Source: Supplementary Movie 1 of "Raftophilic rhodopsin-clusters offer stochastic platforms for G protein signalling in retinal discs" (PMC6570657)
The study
The authors use single-molecule and denser fluorescence imaging to examine how rhodopsin, its G protein transducin and other membrane molecules behave in native discs from bullfrog (Rana catesbeiana) rod photoreceptors.

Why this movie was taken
It is part of the basic description of single rhodopsin molecules (label "Rh"). Mechanically broken rod outer segments stand on glass, exposing a disc about 8 µm across. Rhodopsin is probed with an antibody fragment (Fab′-1D4) carrying a near-infrared dye, at a very low dose (0.2 nM in the matching figure), so spots are single labelled molecules. The disc is probably dark-adapted, as in that figure. Imaging uses a highly inclined 750-nm laser on a TIRF microscope, acquired at 30 frames per second. Greyscale is dye fluorescence; coloured lines are trajectories of individual spots from tracking software (the exact colour code is not stated for the movie). The printed clock runs from 0 to 6 s. The scale bar is probably 2 µm, as in the matching figure.

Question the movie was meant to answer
Do individual labelled rhodopsin molecules move in the disc membrane or stay in place, and how does this compare between molecules?

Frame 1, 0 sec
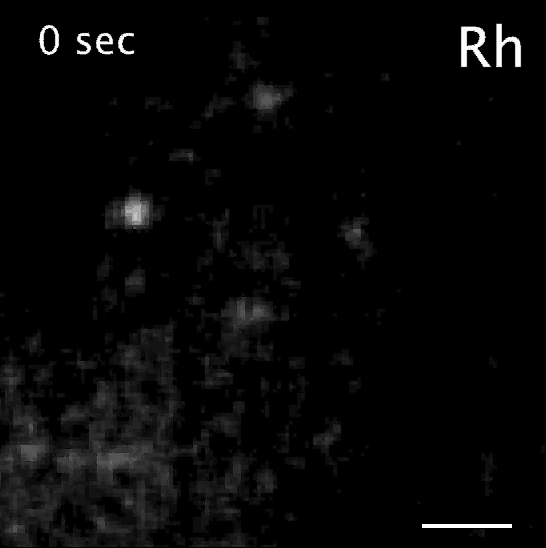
Rhodopsin, the rod's light receptor, sits in the disc membrane at very high density, and only a few of its molecules carry a dye here. In a living rod, a photon isomerises its retinal, and the active receptor then switches on transducin at the cytoplasmic face, leading through phosphodiesterase to cGMP breakdown. Because these are membrane proteins meeting on a surface, their lateral mobility affects how often they collide. Earlier bulk measurements in amphibian rods found that rhodopsin diffuses rapidly, but an average can hide slow or transiently clustered molecules. Following individual receptors tests this directly.

Fab′-1D4 binds rhodopsin's cytoplasmic C-terminal tail, which the broken outer segment exposes. If the disc is dark-adapted, most receptors should be inactive, and 750-nm light should excite the dye while activating very little rhodopsin.

At time zero a handful of separate spots stand out, one clearly the brightest, so labelled receptors are far enough apart to follow individually. The vast unlabelled majority is invisible, so the dark areas are not empty membrane. Some fainter spots look smeared, perhaps from movement during the exposure, though noise or defocus could do the same. The patchy haze on one side is probably out-of-focus or background fluorescence. No trajectories are drawn yet, so a single frame cannot separate mobile from stationary receptors.

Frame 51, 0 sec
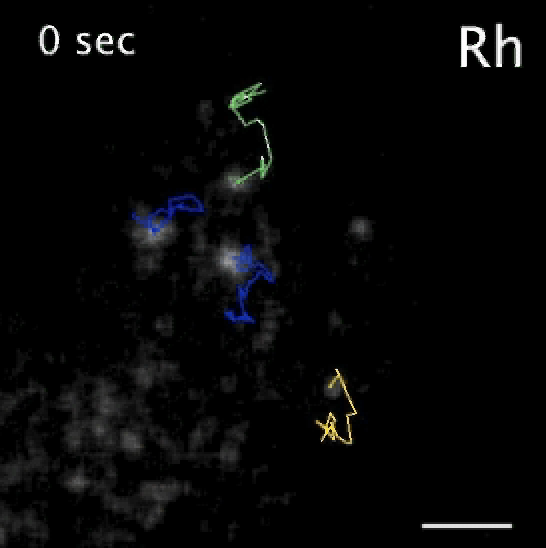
Rhodopsin is clearly mobile: within the first second, all four tracked receptors wander through the disc membrane on jagged paths. Each goes its own way, with the left-hand molecule travelling out and looping back while the uppermost ends about 2 µm from its start, if the scale bar is 2 µm. Drift of the whole disc would have carried them together, so this is most simply thermal diffusion. Net shifts of roughly 0.5 to 2 µm in 0.8 s fit the 0.4-0.5 µm² per second measured in bulk for amphibian rods (PMC2736152), though four short tracks give no reliable coefficient.

The pace varies within a molecule. The uppermost and lowermost receptors first jitter within a small patch, then move off in longer steps. This could reflect brief trapping in a cluster or a slower membrane region, but a random walk also lingers by chance, and dim spots are localised poorly. Untracked signal to the right also shifts, over a little more than 1 µm, but flickers too much to show whether it is one mobile receptor or several.

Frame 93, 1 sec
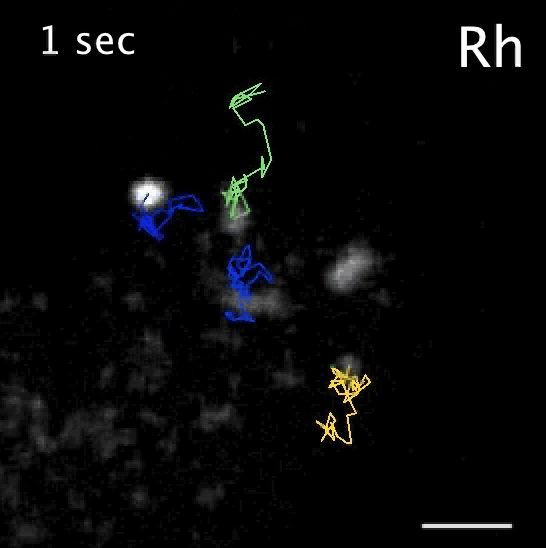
Rhodopsin keeps moving but covers less new ground: over the next 0.7 s, all four tracked receptors mostly recross patches about 1 µm wide. The uppermost and lowermost show it best. Each had begun in a tight patch, run more than 1 µm, and now fills a second tight patch, as though alternating between free diffusion and brief confinement. Probable causes are transient association with other rhodopsins, or a membrane region that slows them. Monovalent Fab′ should not crosslink receptors itself. Still, paths this short can revisit ground by chance, so trapping is not proven.

None is fixed in place: the central receptor retraces part of its earlier path, and the left one ends with a step out of its patch. The left spot is now brighter and rounder, perhaps because slow movement blurs it less, though dye flicker or an overlapping second molecule is possible.

Untracked signal to the right shifts by well over 1 µm and stretches, and a second bright spot flashes briefly between it and the lowermost receptor. More than one mobile labelled receptor may therefore be moving there without being tracked.

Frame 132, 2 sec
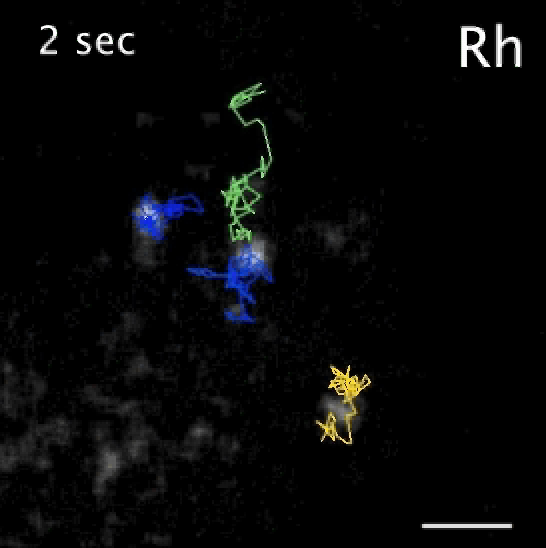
Rhodopsin is still diffusing, and three of the four tracked receptors now leave a patch and come back to it. The central one darts about 1 µm to the left, pauses there, then returns. The left one goes back along its earlier loop, lingers partway, and ends in its original patch. The uppermost one drops about 0.5 µm or a little more, jitters in a small area, then climbs back. These pauses and returns could mean a slower stretch of membrane or short-lived contacts, but two-dimensional random walks also readily revisit ground, so they don't establish a fixed trap.

The uppermost and central receptors come within about 1 µm of each other, then part, with no sign of lasting association. The lowermost jitters in its second patch for the first 0.4 s or so, after which its track stops growing. Spots then appear beside and just below the patch, probably the same receptor leaving, so the unchanged track should not be read as continued confinement.

The untracked signal to the right fades, perhaps through bleaching, blinking, Fab′ unbinding or faster motion.

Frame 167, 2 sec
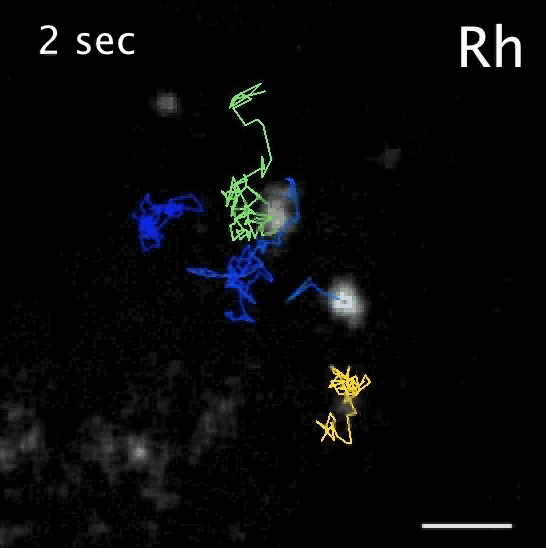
Rhodopsin again shows how unlike neighbouring stretches of one path can be: after lingering in its patch, the central receptor leaves and travels nearly 2 µm in well under a second. So whatever slowed it, if anything, was brief. On its way out, it overlaps with diffuse untracked signal and the combined spot brightens, but the two then separate, which argues against lasting association. It next passes beside the uppermost receptor, which is still filling its roughly 1 µm patch; their signals now nearly merge, so the tracker could confuse them.

A new track starts to the right and ends at a bright spot. This may be the untracked molecule seen earlier, making permanent bleaching a less likely reason for its fading. The left receptor brightens strongly, shifts slightly, then disappears, through blinking, defocus, bleaching or Fab′ loss. A compact untracked spot shines for about 0.2 s some 3 µm from it, while the left one is still visible, so this is a separate labelled molecule or particle.

The lowermost spot returns briefly to its first patch while its track stays frozen, so this receptor remains mobile although the tracker has lost it.

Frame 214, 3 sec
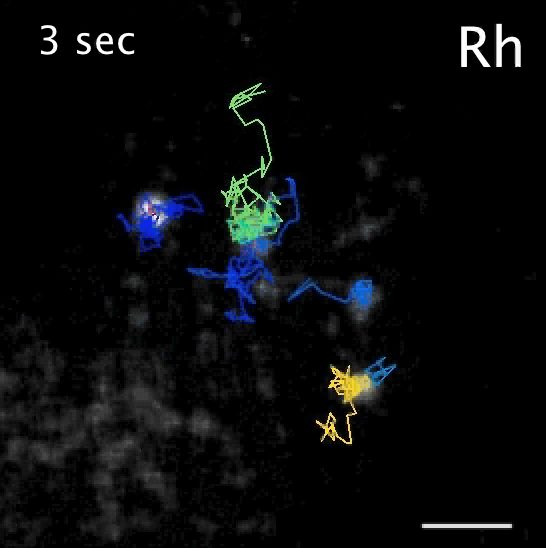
Rhodopsin now shows its clearest slow phase: after its initial run, the receptor on the right jitters within about 0.5-0.7 µm for the rest of this 0.8 s interval. Its spot first blazes to saturation for about 0.1 s, then falls abruptly to a faint level. Slow motion, sharp focus, dye flicker or an overlapping second label could cause the burst. The tracker adds positions throughout, so missed detections alone are unlikely to explain the slow phase. Brief association with unlabelled rhodopsins or a slower patch of membrane could hold it, but one short episode can't separate these from chance, and poor localisation of a dim spot adds to the jitter.

The left signal returns, brightens, vanishes and returns again in or beside its old patch. Its disappearances are therefore more likely blinking or defocus than permanent bleaching or Fab′ loss, unless a second labelled receptor has arrived.

The uppermost and central receptors' tracks now overlap in a patch about 1 µm wide. The fluorescence there keeps shifting and no two spots separate cleanly, so shared confinement, pairing and swapped identities all remain possible. Likewise, the lowermost spot moves back to its second patch and past its edge, where a new track starts, so this is probably the same molecule relabelled.

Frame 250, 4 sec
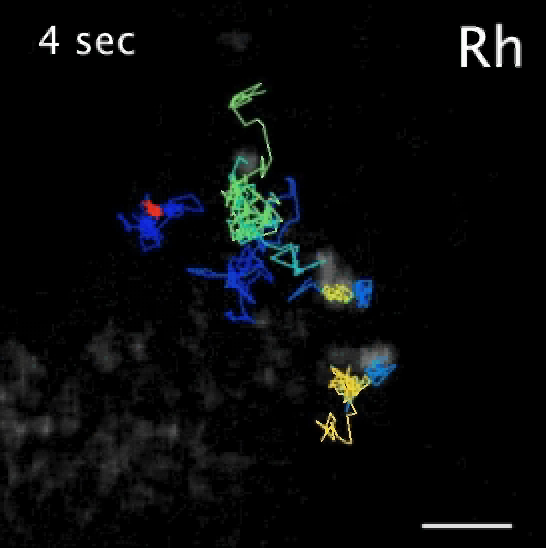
Rhodopsin's shared patch breaks up: two receptors now separate, so any pairing there was brief. One stays in the uppermost patch and finally climbs out of its top. The other leaves toward the right-hand receptor, turns back, then runs out again, about 1.5 µm in all. It ends so close to the right-hand receptor that their signals join, which so far shows proximity rather than binding. Which of the two was originally the central receptor remains uncertain.

The right-hand receptor's slow phase ends with a shift of about 0.5 µm, but a new track, probably the same molecule, then jitters in another small patch next to the first. The left receptor is slowest, staying within about 0.5 µm before its signal vanishes again. For about 0.2 s another untracked spot shines some 1.4 µm from it while the left receptor stays in view, so more than one labelled receptor probably visits this region. Brief clustering or locally slower membrane could explain both slow episodes.

The lowermost receptor apparently dips below its patch, then moves to the neighbouring one. The newer track there follows both moves, strengthening the relabelling explanation.

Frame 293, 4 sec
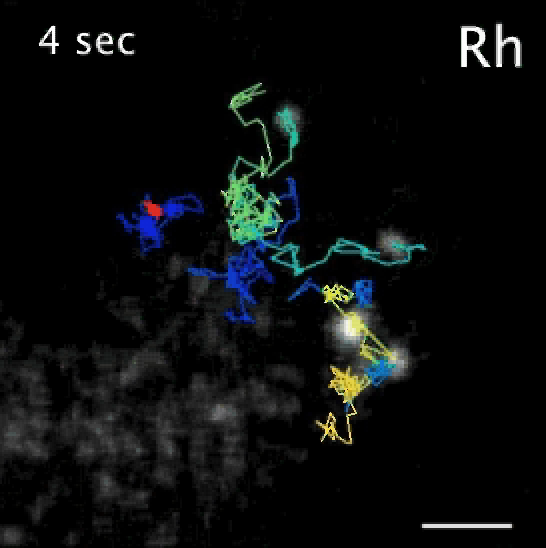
Rhodopsin's close approach to its right-hand neighbour proves to be a passing encounter. The travelling receptor soon parts from it, runs outward, doubles back about 1 µm, then runs out again to about 2.3 µm from where it began, all within roughly 0.6 s, and is already turning back. Such reversals fit diffusion better than directed movement.

The right-hand receptor, confined for over a second, now moves freely as well. It slips out of its patch, reaches the lowermost receptor about 1.5 µm away, and apparently returns partway. Their signals merge briefly, so the two could have swapped identities, but two spots separate again, with no sign of a lasting pair. One then brightens strongly, perhaps through slower motion, better focus or dye flicker; an overlapping second molecule is also possible.

The uppermost receptor runs about 1 µm out of its patch, then slows within a new, smaller area. Slow and fast phases therefore look like temporary states of one molecule, probably reflecting short-lived contacts or local membrane differences, if not chance. The left receptor stays undetected.

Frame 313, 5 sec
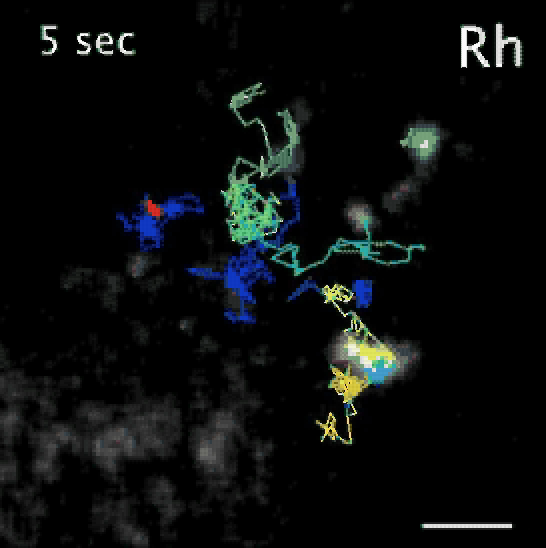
Rhodopsin's mobile receptors slow again, and a newly tracked one appears beyond the travelling receptor's outer loop. It quickly brightens to a compact spot and shifts within about 0.5 µm, but 0.2 s is too short to call it confined. Faint smeared signal nearby just beforehand suggests a labelled receptor that slowed, and a spot also showed in this area for a few exposures about 2 s earlier. A recovering dye, better focus or fresh Fab′ binding would look similar.

The travelling receptor, so recently fast, hovers dimly in a small area before stepping out by about 0.7 µm. The uppermost one lingers, then drops roughly 1 µm back along its own path, so its latest slow area was not a fixed trap either.

The right-hand and lowermost receptors come together again, and their signals now form one bright, elongated patch. A repeat encounter could reflect short-lived association or a shared slow region of membrane. Overlapping spots cannot prove contact, and chance re-encounter remains possible. The left receptor is still undetected.

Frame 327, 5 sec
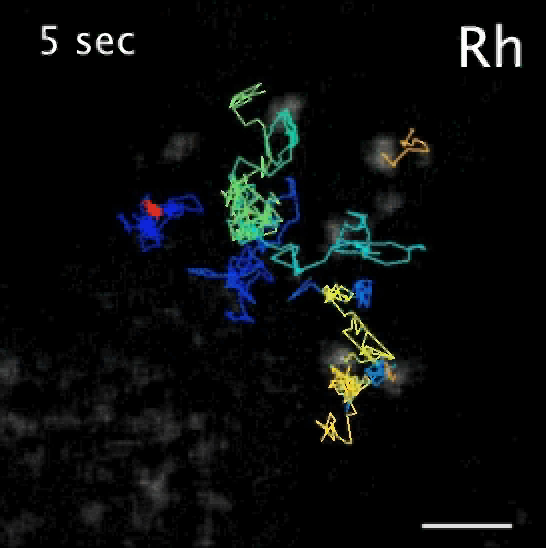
Rhodopsin's second close pairing also dissolves: the right-hand and lowermost receptors, whose signals had joined in one elongated patch, resolve into two spots about 1.4 µm apart. Any association was therefore short-lived, and two freely diffusing receptors meeting again by chance remains possible. The spot on the lower right brightens sharply and then dims, while a new track starts there. The tracker is probably relabelling one of the pair, so which is which is uncertain.

The newcomer at upper right leaves its spot, shifting about 0.8 µm toward the other receptors, so nothing held it there for long. The uppermost receptor drifts back up to the slow area it had just left, and the travelling one doubles back within about 0.7 µm, dimly. Such revisits could mark locally slower membrane, but random walks make them too.

A faint untracked spot shows up and to the right of the left receptor's patch. A spot shone in this region earlier alongside the left receptor, so this is probably a different molecule, and the left receptor itself is still undetected.

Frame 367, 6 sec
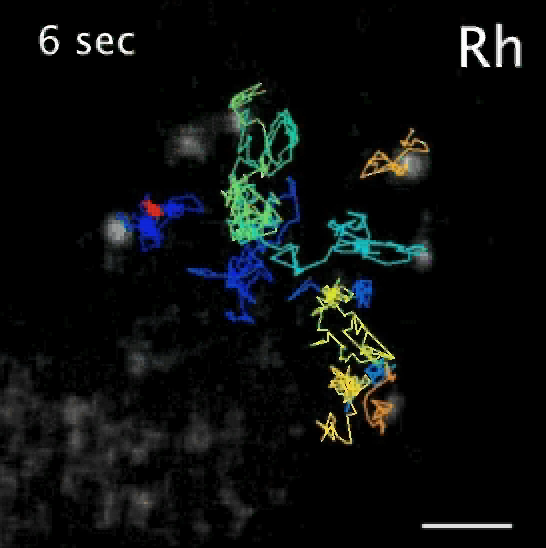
Rhodopsin is still switching between slow and fast stretches after 6 s, with no tracked receptor permanently fixed. The pair that separated keeps parting: one member wanders about 1.4 µm back into the second of the right-hand receptor's two adjoining slow patches, while the other curves away roughly 1 µm, then jitters within about 0.5 µm. That return could mark a locally slower stretch of membrane, though identities are uncertain and random walks revisit ground too.

The travelling receptor hovers in two adjoining areas, then darts over 1 µm back to the far end of its earlier loop. The uppermost one descends and climbs again by a new route, while the newcomer at upper right doubles back within about 1 µm.

A bright spot reappears beside the left receptor's old patch, probably that molecule, and the fainter spot above coexists with it, as expected if that is a different receptor. Overall, all are mobile, probably through similar temporary states rather than separate fast and slow populations, but six seconds cannot prove that.

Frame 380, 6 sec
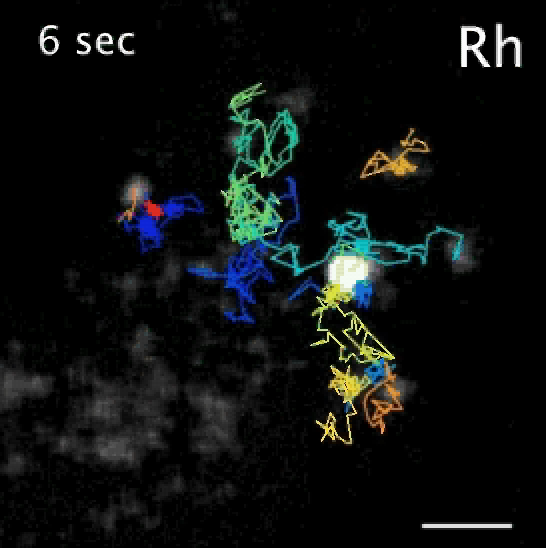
Rhodopsin is still diffusing when a saturated spot nearly 1 µm wide appears abruptly beside the right-hand receptor's old patches. It is the largest burst so far, though the right-hand receptor's own spot was also saturated and nearly as wide for about 0.1 s earlier. Saturation hides how many dyes either contains. A dye-bearing aggregate or debris passing through or landing is more likely than rhodopsins converging, since no spots are seen gathering there, but a receptor brightening or overlapping another label is possible. The receptor last followed into that patch had just stepped out by about 0.7 µm and was moving on faintly beside the travelling receptor's path. The glare now covers its position, so its fate is unclear.

Elsewhere, the travelling receptor passes the far end of its loop and reaches about 0.8 µm of new ground. A new track picks up the left signal, which dims, returns and shifts nearly 1 µm, supporting a mobile receptor with an intermittent signal. The newcomer and the lower member of the separated pair mainly jitter within small areas.

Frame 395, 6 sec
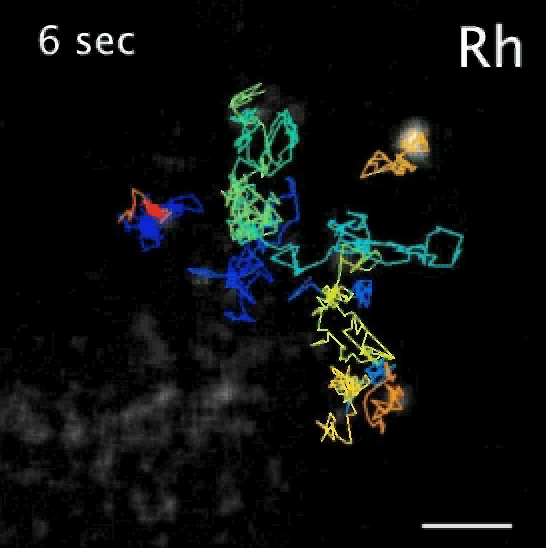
Rhodopsin carries on diffusing, while the very bright spot vanishes after a single exposure. A dye-bearing aggregate or debris briefly crossing the illuminated layer fits such a short life best, since bleaching so many dyes at once, or rhodopsins clustering and dispersing that fast, is unlikely.

The track beside it takes a position within the glare, so the tracker probably used the flash itself as one point of the receptor's path. The track then wanders over about 0.9 µm on a faint signal, between the right-hand receptor's old slow patches and the travelling receptor's path, without re-entering those patches. The receptor may have survived, though the tracker could have linked across the flash to another molecule.

The newcomer leaves one small patch, shifts roughly 0.6 µm and brightens to a compact spot while staying within about 0.5 µm, as slower motion would produce, though dye flicker or focus could too. The travelling receptor closes its loop and heads back, and the left one returns dimly to its patch. Mobility thus still differs between moments as well as between molecules.

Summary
Rhodopsin is the rod's photon receptor. Once active it must meet transducin on the disc membrane, so lateral mobility shapes signalling. Here Fab′-1D4 marks single receptors, probably mostly inactive, among a vast unlabelled majority. At 0 s a few separate spots are visible. Within the first second all four tracked receptors wander independently, as thermal diffusion predicts, and by 2 s each has mixed tight jitter with longer steps. From about 2.8 to 4.2 s the right-hand receptor jitters in two adjoining patches, each roughly 0.5 µm wide, while two others share a 1 µm patch and then part. Between about 4.3 and 5.4 s the right-hand receptor moves freely, meets the lowermost one, separates, meets it again and separates again. By 6 s another receptor has run more than 2 µm across the disc, and the newcomer later jitters brightly in a small area. A saturated flash lasting one exposure near 6.3 s was probably passing debris, though a tracked spot had briefly saturated too. The left signal blinks but stays near its starting region, where a separate untracked spot also comes and goes. Brief clustering or local membrane differences could explain the slow stretches, though neither is shown.

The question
The movie answers the first half clearly: labelled rhodopsins move, and none tracked stays fixed throughout. The 2-s frame shows separate, differently shaped paths, which whole-disc drift would not produce. The comparison between molecules is answered only partly. By 6 s the left receptor has kept within roughly 2 µm, while the uppermost and travelling ones have ranged farther. The right-hand receptor is confined at 4 s and has moved away by 5 s, so differences within one molecule rival those between molecules. Few tracks, blinking, missed detections and possible identity swaps prevent reliable diffusion coefficients or proof of distinct mobility states. An untracked immobile receptor could have been missed, and bulk measurements in amphibian rods do report an immobile fraction, averaging about 17-35% (PMC2736152).

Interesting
First, single receptors seem to alternate between slow and fast stretches (right-hand receptor, 3 to 5 s). This could reflect transient clustering with unlabelled rhodopsin. I am moderately sure of the pattern, but not the cause. Hidden Markov analysis of many tracks against simulated random walks, with and without cholesterol depletion, would test it.

Second, the right-hand and lowermost receptors met twice between about 4.4 and 5.3 s and parted each time. This could be brief dimerisation or chance re-encounter, and my confidence in dimerisation is low. Two-colour Fab′ labelling would resolve identities; co-diffusion times could be compared with simulated non-interacting pairs, and single-molecule FRET could test for contact.

Third, receptors return to the same places, including a patch that two seemed to share around 3 to 4 s. Fixed slow regions are possible, and amphibian discs also have deep incisures that can slow diffusion across the disc (PMC2736152). My confidence is low, because random walks revisit ground. Mobility maps pooled from hundreds of tracks per disc, aligned with an incisure or membrane marker, would tell.

